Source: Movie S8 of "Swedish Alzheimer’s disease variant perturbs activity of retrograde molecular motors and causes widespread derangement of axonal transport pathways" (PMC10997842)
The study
The authors differentiate human neural stem cells (H9-derived) into neurons for about 40 days, transduce them with tagged amyloid precursor protein (APP), either wild type or carrying a familial Alzheimer's disease variant, and film the movement of fluorescent particles in axons by live confocal microscopy with a 63x oil objective.

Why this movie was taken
It is a tag control. The neurons express wild-type APP fused to turbo red fluorescent protein (tRFP), for comparison with wild-type APP fused to GFP. There is one panel, a stretch of a thin neuronal process; bright spots are tRFP-tagged APP particles. The display appears to be pseudo-coloured by intensity (dark blue low, green to yellow high), not the true colour of the tag. The methods give 2 frames per second for 30 s or 4 frames per second for 60 s; which applies here is not stated, and no clock is printed. The length of the white scale bar is not given. The frames do not label which end faces the cell body.

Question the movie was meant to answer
How do wild-type APP particles carrying the tRFP tag behave along the axon, and does the choice of tag matter?

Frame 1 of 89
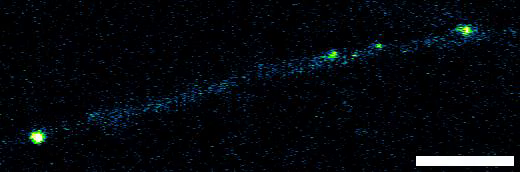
This is a stretch of axon from a human neuron, carrying wild-type APP fused to tRFP. APP is a single-pass membrane protein, so after leaving the Golgi it must travel in membrane carriers. From other work, kinesin-1 carries APP outward along microtubules and dynein carries it back toward the soma [PMC7269668]; both motors can share one cargo, giving runs, pauses and reversals. The movie asks whether APP carriers still behave this way with tRFP in place of GFP. The concern is real, because TurboRFP is a dimer [PMC9674635] and could in principle cluster APP or alter its sorting.

At the start, the axon holds few, unequal APP carriers: one intense particle near one end of the stretch, two smaller ones close together further along with a still fainter spot between them, and another near the opposite end. The intense one probably holds much more APP, perhaps as a large endosome or lysosome or several unresolved vesicles; the dim ones are closer to what small transport vesicles would give. Faint, grainy signal along the shaft may be APP in unresolved vesicles or axonal membrane, or partly autofluorescence. One frame cannot separate moving from parked carriers, and without a marked soma, direction cannot be called anterograde or retrograde.

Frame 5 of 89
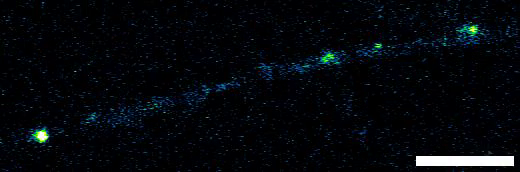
The four obvious APP carriers only edge along the axon, while a much fainter one moves faster among them. The far carrier shifts most, by about half its width away from the middle pair, and the intense carrier creeps the same way by rather less. Their small middle neighbour stays put, so drift of the whole axon does not explain these advances. The faint spot between the middle pair steps toward the larger middle carrier by frame 2 and is lost against it by frame 3; at frame 5 that carrier is stretched, with a second peak on the side of the intense carrier. A small vesicle may therefore be passing over it, which would also account for most of the larger carrier's apparent step.

The slow creep would fit large organelles whose motors are engaged only intermittently or are opposed, perhaps by kinesin and dynein pulling against each other, or by tethering or crowding in a thin axon. Slow displacement of the cytoplasm around them is an alternative. Every third frame is a repeat, which would put about three frames in each second if imaging was at 2 per second. It is too early to judge the tag.

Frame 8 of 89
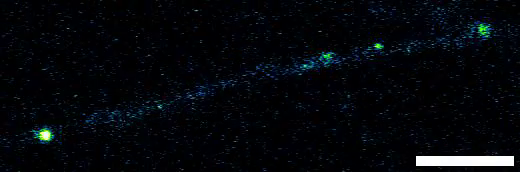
A small APP vesicle now emerges on the other side of the larger middle carrier, separates from it at frame 6 and is well clear by frame 8. It lies on the same straight, constant-speed track as the faint spot that approached from between the middle pair, so it most likely passed over or alongside the carrier rather than budding from it. If images were taken 2 per second, it covers about a fifth of the scale bar each second, several times faster than any other carrier's average so far. That is what a small vesicle with engaged motors and little drag would do.

The far carrier is also clearly moving: it advances in two successive steps, in total about its own width, away from the middle pair. The most intense carrier keeps creeping in the same direction, covering less than half that distance, and the smaller middle carrier still does not move, so the axon is not simply drifting. The larger middle carrier stays nearly in place. The far carrier's lower peak may reflect a focus change rather than APP loss. The tRFP tag therefore does not prevent movement, including fast movement, though direction relative to the soma remains unknown.

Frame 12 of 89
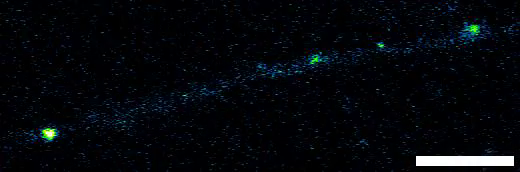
The far carrier has reversed: after its advance away from the middle pair, it pauses and then moves back toward them in two successive steps, together about its own width. The larger middle carrier travels the same way, toward the intense carrier, stepping at each new image and covering about its own width. This fits one cargo carrying opposing motors, kinesin and dynein, with the winning side changing, though elastic recoil from a tether could also pull the far carrier back.

The small fast vesicle makes one more full step toward the intense carrier by frame 9, then appears to stall at frame 11 and is no longer distinct at frame 12, having paused out of focus or left the resolvable range. The intense carrier and the small middle one stay put until the last frame, when both shift slightly the opposite way by a similar amount. That shared step could be axon drift, so it is weak evidence for continued creep, but drift cannot explain carriers moving against it. APP-tRFP carriers can therefore move in both directions along this axon, and one of them quickly.

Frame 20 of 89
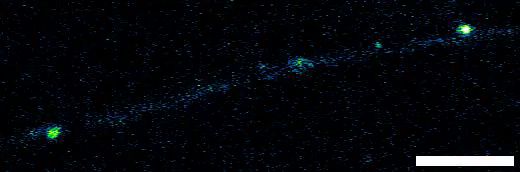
The axon is moving APP carriers in opposite directions at once. The larger middle carrier covers the most ground, travelling a little over its own width toward the intense carrier at a gradually slowing pace. The far carrier finishes its reversal in smaller steps by about frame 17, then holds at the place where it began the movie. That exact return is what a tether or docking site pulling the carrier back would give, although a brief switch in the winning motor followed by re-docking would look the same. The intense carrier, after one small step, pauses and then creeps toward them. The small carrier between the other two barely shifts, so neither drift nor uniform axon shortening explains these movements.

The far carrier becomes compact and bright while the intense and middle carriers dim, and the middle one spreads. That is better explained by a tilt in focus than by APP transfer or loss. So far the large tRFP-tagged carriers show slow, saltatory, bidirectional movement alongside one small fast vesicle; comparing tags still needs the GFP data.

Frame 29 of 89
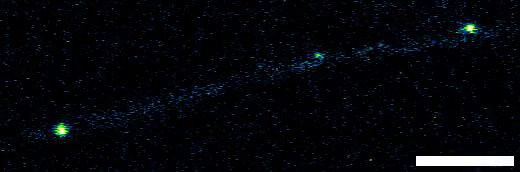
The middle APP carrier may be reversing. It is a dim patch spread along the axon for the first few frames, with a weak second concentration on the side of the far end; at frame 24 a compact spot appears there, at one edge of the axon, and advances step by step toward the far end, by about one and a half to two of its own narrow widths. If it is the same cargo, opposing motors have exchanged dominance; but because that second concentration was already present while the patch was still moving the other way, and dim signal remains behind, a separate vesicle coming into focus is about as likely.

The intense carrier creeps the same way by about half its width, in several small steps, then stalls. The far carrier is parked until the last frame, when it steps away from the others while the intense one holds, so drift alone cannot explain the movements. The small carrier stays fixed and dims sharply in the last frame without shifting, which points to defocus.

The intense carrier's brightness recovers without visible fusion, supporting focus change over APP loss earlier. The movement of these larger APP-tRFP carriers remains saltatory and short-range.

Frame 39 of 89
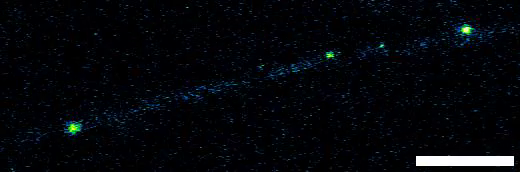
The axon now releases its largest APP carrier from near-standstill: the intense carrier barely creeps at first, then from about frame 35 moves roughly three times faster toward the others, covering most of its own width by frame 39. This abrupt onset suggests that a motor team engaged or an opposing pull or tether gave way. The compact middle carrier advances the same way by slightly more than its width, with a small backstep on the way.

The far carrier completes a second excursion: it edges outward at frame 30, then returns by about frame 35 to the very position it held before, and wavers there. Two outings ending at one place fit a carrier docked or tethered at a local site, with motors only briefly pulling it away. The small carrier regains brightness and holds position between these moving neighbours, arguing against whole-axon drift and suggesting a tethered or motor-inactive cargo.

The intense carrier dims without a visible vesicle leaving, so APP loss is unproven. APP-tRFP carriers thus still pause, restart and reverse individually.

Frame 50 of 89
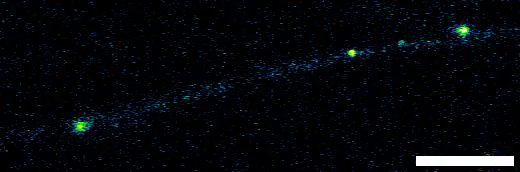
The axon now moves both middle APP carriers the same way, in the clearest shared run so far. They barely shift at first, then from about frame 41 or 42 speed up toward the far end. The larger covers about three of its compact widths and the small one nearly as much, so the gap between them hardly changes. At 2 images per second this is about a fifteenth of the scale bar each second, several times slower than the small vesicle seen at the start. The small carrier is therefore not permanently tethered or motor-inactive, as I suggested earlier.

Each cargo may have engaged motors of the same polarity, but their near-equal pace also allows a physical link or local sliding of the microtubules or cytoplasm carrying both. Whole-axon drift does not explain it: the intense carrier creeps the same way by only about half its width, while the far carrier wavers at its usual site and ends slightly displaced toward them. The larger middle carrier becomes brighter without meeting its neighbour, so refocusing is likelier than fusion. APP-tRFP thus supports directed movement of larger carriers too, though direction relative to the soma remains unknown.

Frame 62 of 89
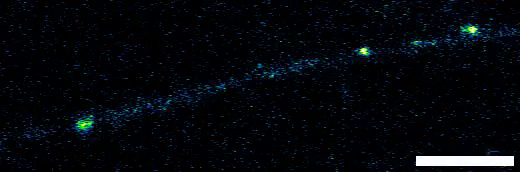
The axon's two middle APP carriers finish their shared run and park, just as the outer two start moving. The larger middle carrier covers about its own compact width toward the far end by frame 54, slows, and stalls from about frame 58. The small one keeps pace at first, then seems to get slightly ahead, but it becomes faint and stretched, so a rigid link is weakened rather than excluded. Their shared slowing could reflect motors disengaging, a local obstacle, or the end of sliding of a common track.

The far carrier stays at its usual site until frame 58, then steps the same way by over half its width. The intense carrier slips back slightly, then creeps forward, fastest at the end; a dim lobe lies on its leading side as it advances, perhaps a second compartment or a parked neighbour it is drawing up to. The stationary middle carrier argues against whole-axon drift for these late movements. Each APP-tRFP cargo therefore still switches between pausing and moving largely on its own schedule, although all four now show net movement in the same direction, which remains unassigned relative to the soma.

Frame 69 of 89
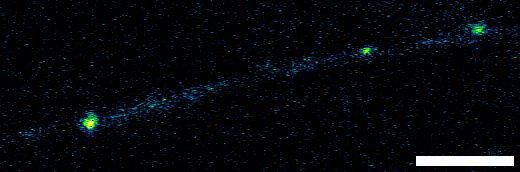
The axon's APP carriers are mostly pausing again, with only short steps toward the far end. The far carrier makes one quick step at frame 63, stalls, then edges on slightly at frame 69. The intense carrier stays nearly parked until frame 67, with the dim lobe still on its leading side, then advances about a third of its width by frame 69 and begins to overlap it. The larger middle carrier gains only a fraction of its width, so these separately timed steps are not simple axon drift. Brief motor engagement against drag, tethering or opposing motors would explain the stop-and-go, but motor identity remains a guess.

The small carrier, faint but traceable, makes one more short advance by frame 66 and then fades into the shaft signal, probably by leaving focus. The intense carrier becomes brighter and more compact while the middle and far ones dim, without any visible fusion, so a focus tilt is likelier than APP gain. The larger APP-tRFP carriers therefore stay intermittent and short-range.

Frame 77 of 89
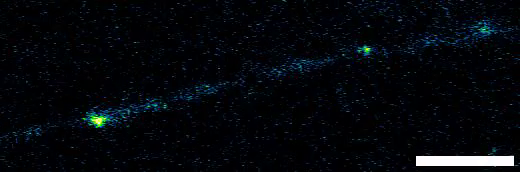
The axon's largest APP carrier turns its late step into a sustained slow run: it advances toward the others across the whole interval, at a nearly even pace, covering about half its width. The far carrier moves the same way by a similar distance, mostly by frame 76, then holds. The larger middle carrier stays parked between them, so the gap behind it closes while the gap ahead opens, which rules out simple axon drift or uniform stretching.

Steady progress without reversal suggests that one motor polarity is winning on the large carrier, but against high drag or resistance; slow local sliding of its microtubules or surrounding cytoplasm is also possible. Its outline changes and the far carrier fades and spreads without visible fission, so focus or changing orientation is likelier than APP loss. The small carrier is not resolved from shaft signal. With tRFP attached, neighbouring APP carriers still run or pause independently, though slowly.

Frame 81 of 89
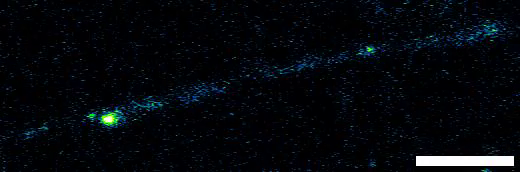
The axon's largest APP carrier appears to leave a small neighbour behind. A lobe sits at its rear at frame 78; the main body then speeds up about threefold, covering over half its width by frame 81, while a small spot stays where the lobe was and a dark gap opens between them. The spot lies close to where the dim lobe sat ahead of the advancing carrier at frames 63–66. The simplest reading is therefore that the carrier drew level with, and has now passed, a separate parked APP compartment in the same narrow axon. A fragment pinched off and left behind is less likely but not excluded, because the two signals overlapped in between. The main body brightens rather than dims, so a large share of APP was probably not lost.

The burst of speed as the gap opens would fit release from crowding or from a contact with the parked compartment. The far carrier also steps forward at frame 80, but fades and spreads, while the middle one edges on by under half its width. The stationary spot argues against simple axon drift, although simultaneous steps could partly reflect shared track movement. APP-tRFP therefore does not hold these compartments in one immobile aggregate.

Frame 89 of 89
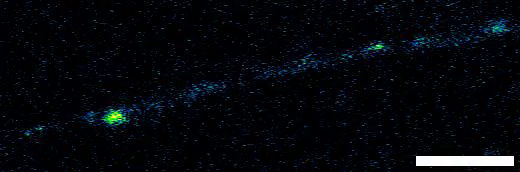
The axon's largest APP carrier finishes separating from the small spot behind it, then stalls. The main body advances about a third of its width, mostly by frame 84, then holds; the spot flickers in brightness but stays in place, so the gap between them widens. This supports two separate compartments, one moving and one parked. The burst that opened the gap decays smoothly to a stop, which could be motors disengaging or a stretched contact relaxing. The main body spreads and dims at the end, as it has done before when going out of focus, so APP loss need not be invoked.

The larger middle carrier edges on by most of its width, and the far carrier advances by a similar or slightly smaller amount, about half of it at the end. All three move the same way, but their different timing and the stationary spot argue against simple drift.

Overall, large APP-tRFP carriers creep, pause and reverse with occasional longer runs, while one small vesicle, at frames 1–9, ran fast and straight. The tag therefore permits both slow and fast motor-like transport, but whether it slows or alters it requires the matched GFP movies and many axons.

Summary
Axons move APP in membrane carriers; other work shows kinesin-1 and dynein carrying it in opposite directions [PMC7269668]. The 89 frames hold 60 distinct images, matching 2 per second for 30 s, so three frames are probably one second. Two kinds of movement appear. A small, faint vesicle ran straight past the larger middle carrier at frames 1–9, at about a fifth of the scale bar per second, then stalled and faded. The larger carriers were slower. The largest crept forward with pauses, sped up at about frames 35–39, ran slowly but steadily at 69–77 and burst ahead at 78–83, travelling about 0.8 of the scale bar in all. The larger middle carrier first moved toward it (6–20), apparently reversed (20–29), and ran the other way with its small neighbour at about 42–54. The far carrier made two outings and returned to one site (5–17, 29–35), stayed there until 58, then advanced. The small carrier ran, then faded after 66. The three carriers still tracked ended displaced the same way. Their separate timing and opposite moves argue against simple drift. Changing brightness was probably mostly focus. Motor engagement against drag or tethering would explain the stop-and-go, but motors were not visualised.

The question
Partly answered. Wild-type APP carrying tRFP enters discrete axonal carriers that move, pause and reverse. Frames 1–9 show a fast run, 8–20 opposed movement and the far carrier's reversal, 42–54 a paired run, and 69–77 a slow sustained run beside a parked carrier. The tag therefore does not abolish fast movement or lock APP into immobile aggregates. In rat cortical neurons APP-EGFP moves at about 1–9 µm/s outward and 1–5 µm/s inward [PMC3889811]; the fast vesicle would reach 1 µm/s if the bar is 5 µm, and the larger carriers would be slower than that range, but the bar length is not stated. Whether the slow majority reflects the tag, overexpression, the cargo type or this axon cannot be told. Whether the tag matters is not answered here: that needs matched APP-GFP movies, known scale, soma orientation and many axons.

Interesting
1. A small vesicle seemed to pass over the larger middle carrier at constant speed (frames 1–9). If so, slow carriers do not block the axon, and slowness belongs to the cargo rather than the track. Confidence is high for the fast movement at 6–9, moderate that it is the same vesicle before and after passing. Faster imaging at higher signal would test it.

2. The far carrier twice left and returned to the same place, within a small fraction of its width, before leaving for good after frame 58. This suggests a tether or docking site, such as an organelle contact; chance motor switching is possible. Confidence is high for the returns, low for the cause. Co-imaging mitochondria, ER and microtubule ends, and depolymerising actin, would test it.

3. The small spot behind the largest carrier at 80–87 lies close to where a dim lobe sat ahead of it at 63–66, so the carrier probably passed a parked compartment rather than shedding a fragment. Confidence is moderate, because the signals overlapped in between. Volumetric imaging with Rab5, Rab7 and LAMP1 markers would separate passing from fission.

